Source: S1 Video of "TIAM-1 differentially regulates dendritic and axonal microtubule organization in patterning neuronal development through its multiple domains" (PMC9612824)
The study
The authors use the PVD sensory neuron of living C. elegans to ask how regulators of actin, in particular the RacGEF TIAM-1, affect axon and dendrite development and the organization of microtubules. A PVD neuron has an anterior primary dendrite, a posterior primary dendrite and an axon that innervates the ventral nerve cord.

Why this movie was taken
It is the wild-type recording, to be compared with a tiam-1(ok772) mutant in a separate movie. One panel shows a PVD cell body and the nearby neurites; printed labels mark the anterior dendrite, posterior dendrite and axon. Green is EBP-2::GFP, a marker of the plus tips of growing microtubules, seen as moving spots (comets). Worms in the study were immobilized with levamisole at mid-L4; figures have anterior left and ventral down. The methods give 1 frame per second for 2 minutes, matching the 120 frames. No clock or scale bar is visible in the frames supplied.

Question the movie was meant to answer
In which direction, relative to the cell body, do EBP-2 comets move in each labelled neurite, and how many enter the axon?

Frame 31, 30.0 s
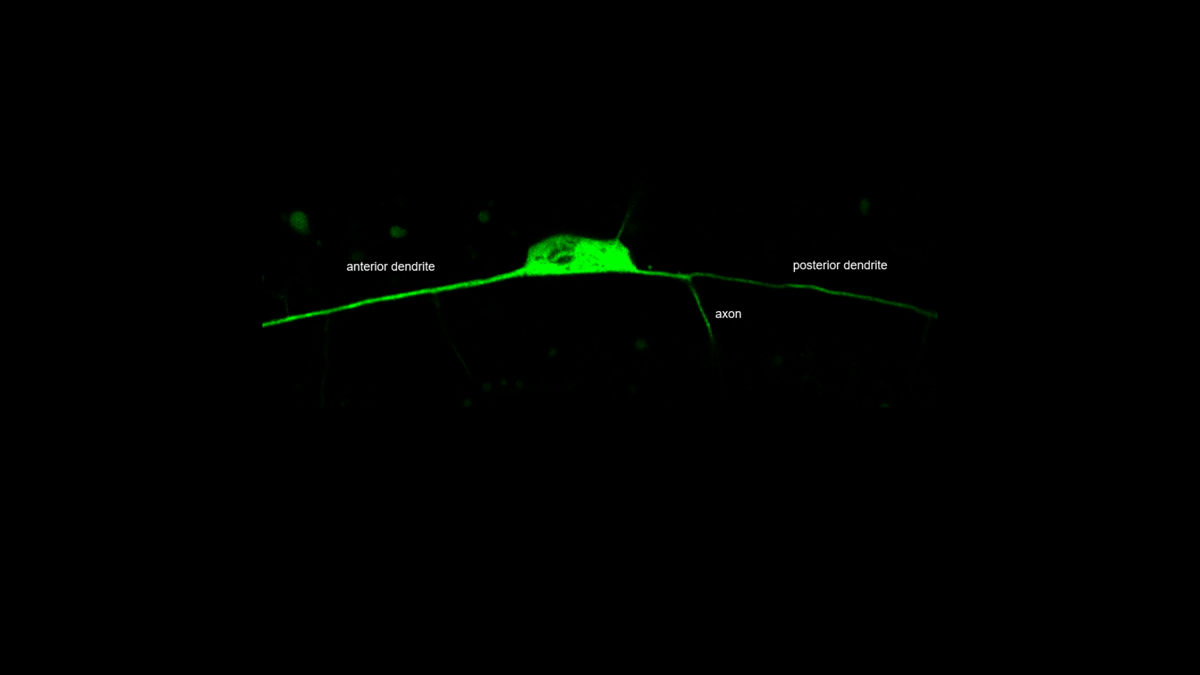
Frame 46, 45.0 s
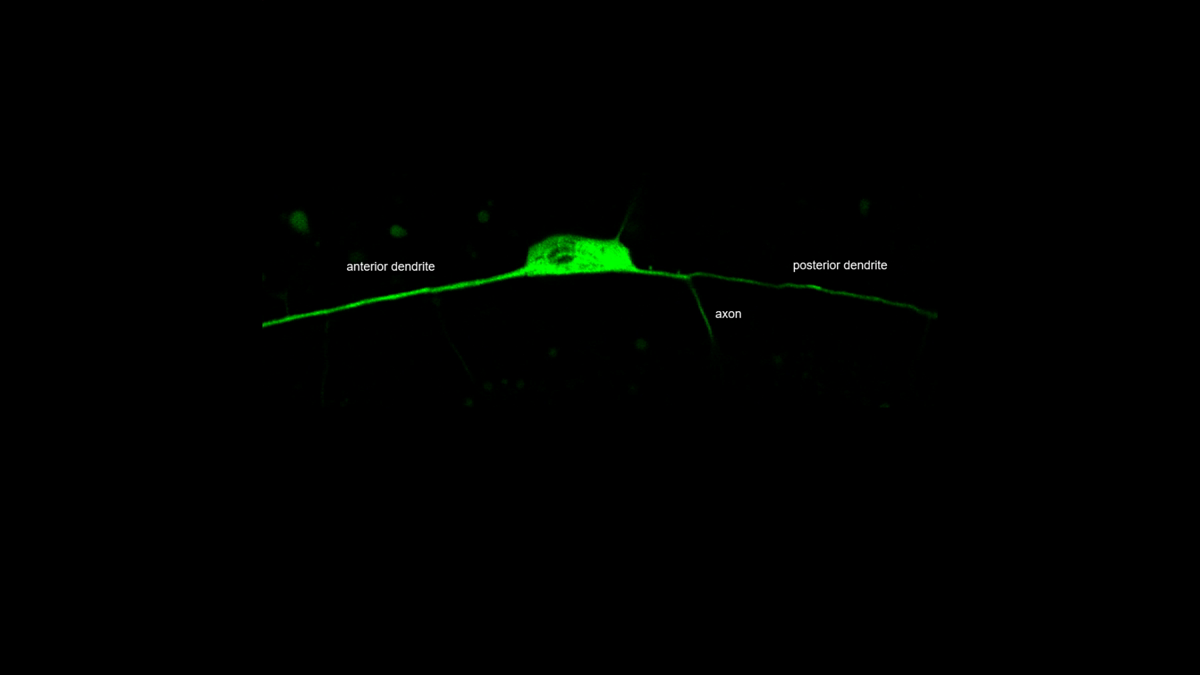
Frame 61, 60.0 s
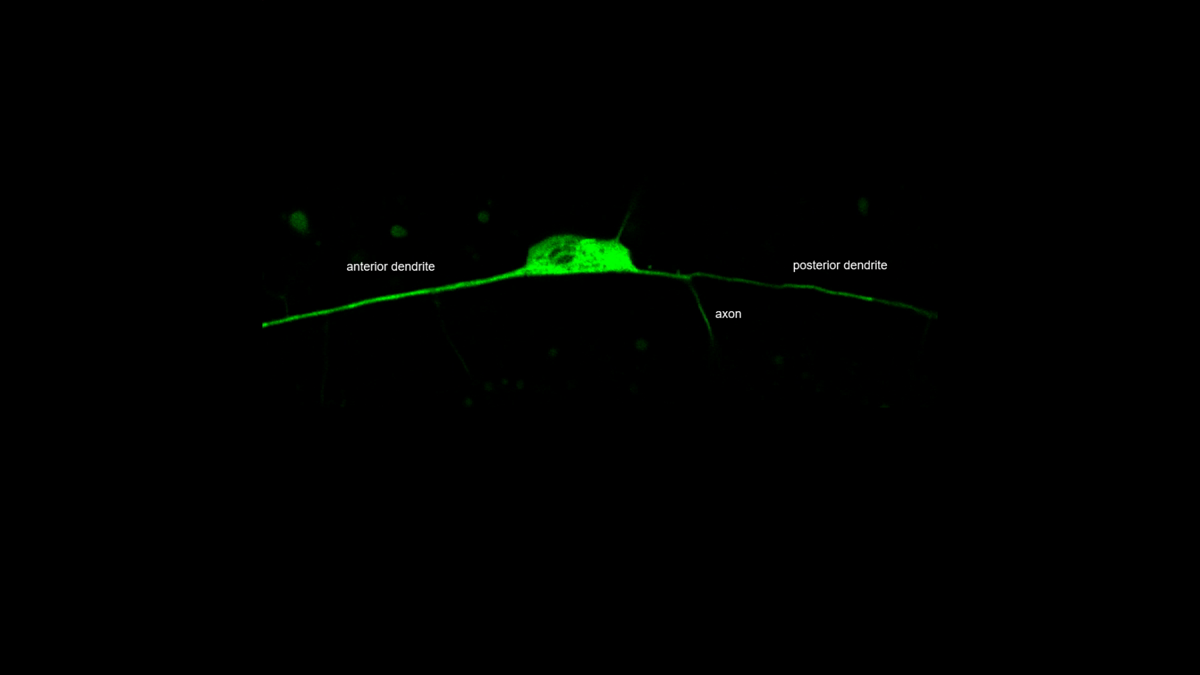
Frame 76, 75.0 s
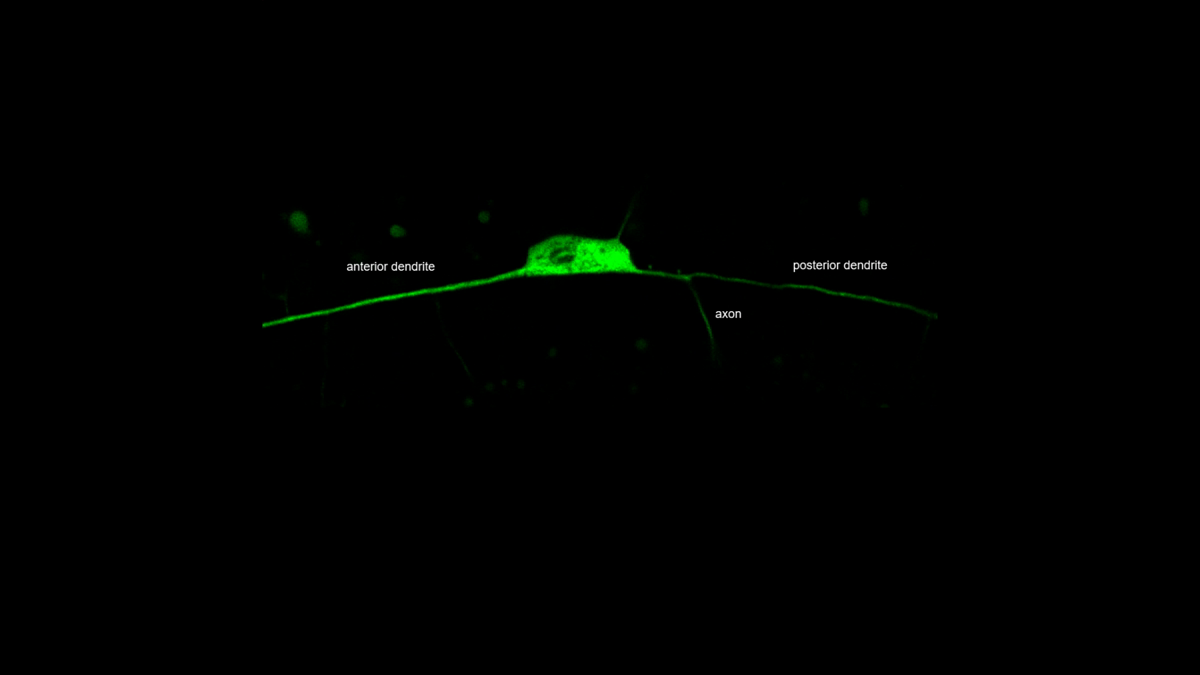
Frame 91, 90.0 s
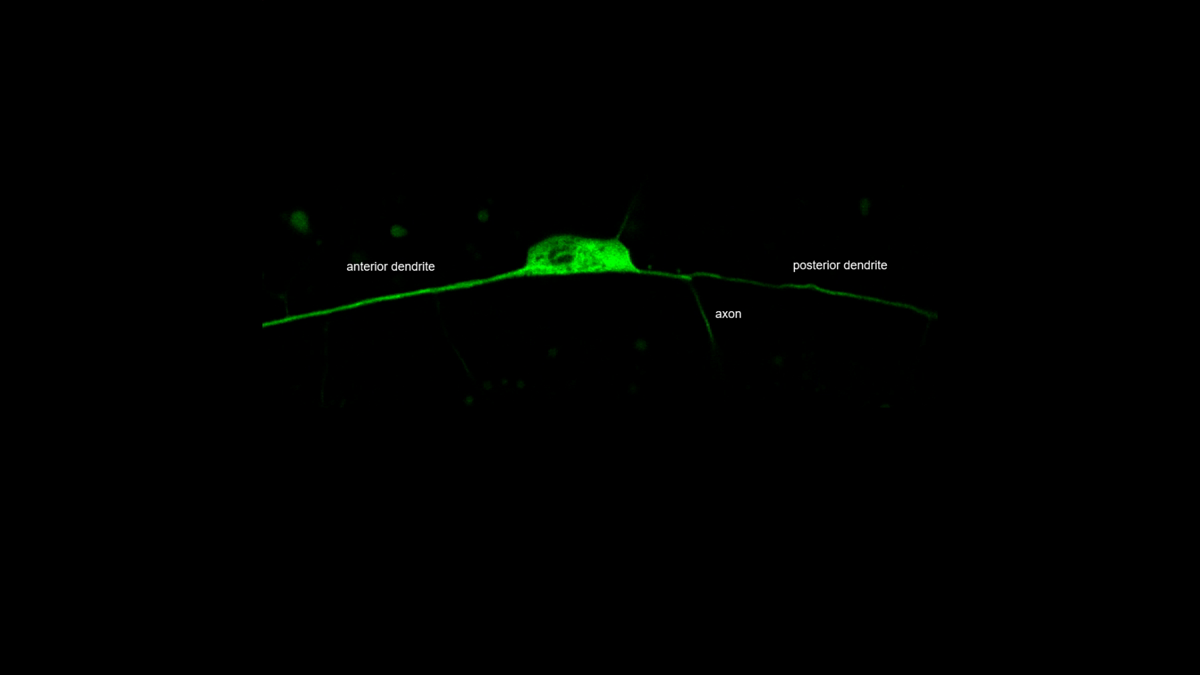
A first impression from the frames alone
Posterior growth restarts near where a faint retreating EBP-2 signal had reached, and the second restart lies farther out. Seen in frames: outward comets run at 0–22, 43–73 and 102–119 s. After the first two stop, a faint raised signal seems to retreat toward the cell body, and the next comet starts near where it had reached. The 102 s start is farther from the cell body than the 43 s start. Established: EB proteins mark growing tips and can weakly label lattice when expressed strongly. Inference: one plus-end-out microtubule may repeatedly shrink and be rescued, with each rescue holding earlier gains. Fresh nucleation or several microtubules in turn remain possible because the retreat is faint.

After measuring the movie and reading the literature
Retreating EBP-2 edge links one comet to next
In the posterior branch of one worm neuron, a faint edge shrinks back after each of two growth runs and the next run starts close to where the edge would have arrived a few seconds earlier, which fits one microtubule shrinking and regrowing, a cycle already described in this branch with labelled tubulin.

What cannot be tested comes first: these movies have no tubulin label, so whether the regrowing end is the polymer that shrank is inference.

In one wild-type cell, three outward EBP-2 comets run along the same stretch of posterior dendrite. In both intervals between them (2 of 2), the slightly raised signal behind the stopped comet is lost from the outside in, along a line moving toward the soma: 852 to 812 at 26-38 s and 896 to 842 at 78-96 s, about 3 px/s. A moving edge fits better than simultaneous loss or fading. Step times fall in order (rho -0.95 and -0.61), shuffling time never reproduces this (0 of 200 each), and comet-free stretches give the opposite sign. Drift is negligible. Against it, a first, looser regression found nothing, and the inner end of the second retreat is weak.

Extrapolated, the edges reach the next starting points at 39.8 s (38.0-42.3) and 97.7 s (90.3-99.7); the comets appear at 43 and 101 s. So the match is close but not seamless: a pause of seconds is needed, or the next comet belongs to another microtubule. The second start is 28 px farther out, as the first reader said, but two points are no trend.

The plainest reading is dynamic instability: catastrophe, shrinkage, a brief pause and rescue, visible because EBP-2 perhaps weakly labels the lattice. I put shrinkage at 85% and same-polymer rescue at 65-70%. Several microtubules overlap here, so a neighbour starting nearby remains possible.

The sign is not general in these data. Of 13 comet ends tested in two movies, 3 show a clear edge and 2 an observed restart. The wild-type anterior dendrite gave 0 of 4 and the axon 0 of 2; crowding may hide edges there, which I did not test. In tiam-1, one of four ends shows a clear edge, directed away from the soma as reversed polarity predicts, but the next comet enters from outside the field.

The source paper scores comet direction and axonal number only; Fig 3D and 3E draw growth lines alone, and the letters add nothing on shrinkage. The biology is known in this dendrite: PMC13132258 followed single GFP::TBA-1 microtubules there, with saw-toothed repeated growth and shrinkage, measured rescue, and slowing growth, and cites a 2025 paper on individual microtubule rescue that I could not open.

The observation is real in this stretch, the rescue reading probable, and the finding largely already known. What remains is practical: an EBP-2 movie can sometimes show shrinkage.

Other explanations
1) Another microtubule or fresh nucleation starts near the place (about 25-30%). Not excluded: several microtubules overlap (steps at 788 and 850), the signal at 810-820 brightens at 83-103 s before comet 3, and both comets appear 3 s after the edge should have arrived. Against: near coincidence in place and time, twice.
2) EBP-2 fading after the comet, nothing shrinking (about 5%). Predicts inner parts lost first or all together; the outer part is lost first and time-shuffled data never match.
3) Retrograde comet or cargo (about 3%). Predicts a peak; the aligned average is a step.
4) Drift, bleaching or display (about 2%). Drift 0.05 px or less; comet-free controls give the opposite slope.
5) Fixed restart hotspot. The starts differ by 28 px; a preference for the 788-850 bright zone is possible but n=2.

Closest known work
Nearest opened: PMC13132258. Same neuron and dendrite, single microtubules by GFP::TBA-1, 'a saw-toothed profile in which the dynamic region repeatedly grows and shrinks', rescue and catastrophe frequencies (control n=16 microtubules, 8 animals), growth slowing with advance, pauses before catastrophe. Differs: tubulin label, NDC-80 question, no statement on successive rescue positions in the text read. Left as new: only that the edge can be seen with EBP-2::GFP, in one stretch.
Liang et al., Curr Biol 2025, 'CRMP/UNC-33 maintains neuronal microtubule arrays by promoting individual microtubule rescue': NOT opened, not found by search; seen only as reference 27.
PMC5399302 (opened): DA9 dendrite, growth coupled to shrinkage by GFP::TBA-1; other neuron.
PMC9714909 (opened): PVD polarity by EBP-2, said to mark the plus end only during growth; no shrinkage in passages read.
PMC4962100 (opened): rescue and catastrophe counted from EB1 in human axons.
PMC7159925 (opened): microtubule anchoring in PVD; no polymer rescue in passages read.

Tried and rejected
Loose-window regression gave no slope (r -0.15, 0.06); replaced by a joint edge model, tighter windows and comet-free and time-shuffled controls. The tighter windows were chosen after that failure. Cycles in the anterior dendrite (0 of 4) and axon (0 of 2) were tested and not found; mutant posterior A and B and mutant anterior did not pass. The idea that the edge runs straight into the next comet without pausing was rejected by the bootstrap. A ratchet of restart positions cannot be tested with two points. My first draft said the microtubule shrinks about half way and that the cycle repeats in the mutant; both were too broad and are withdrawn.

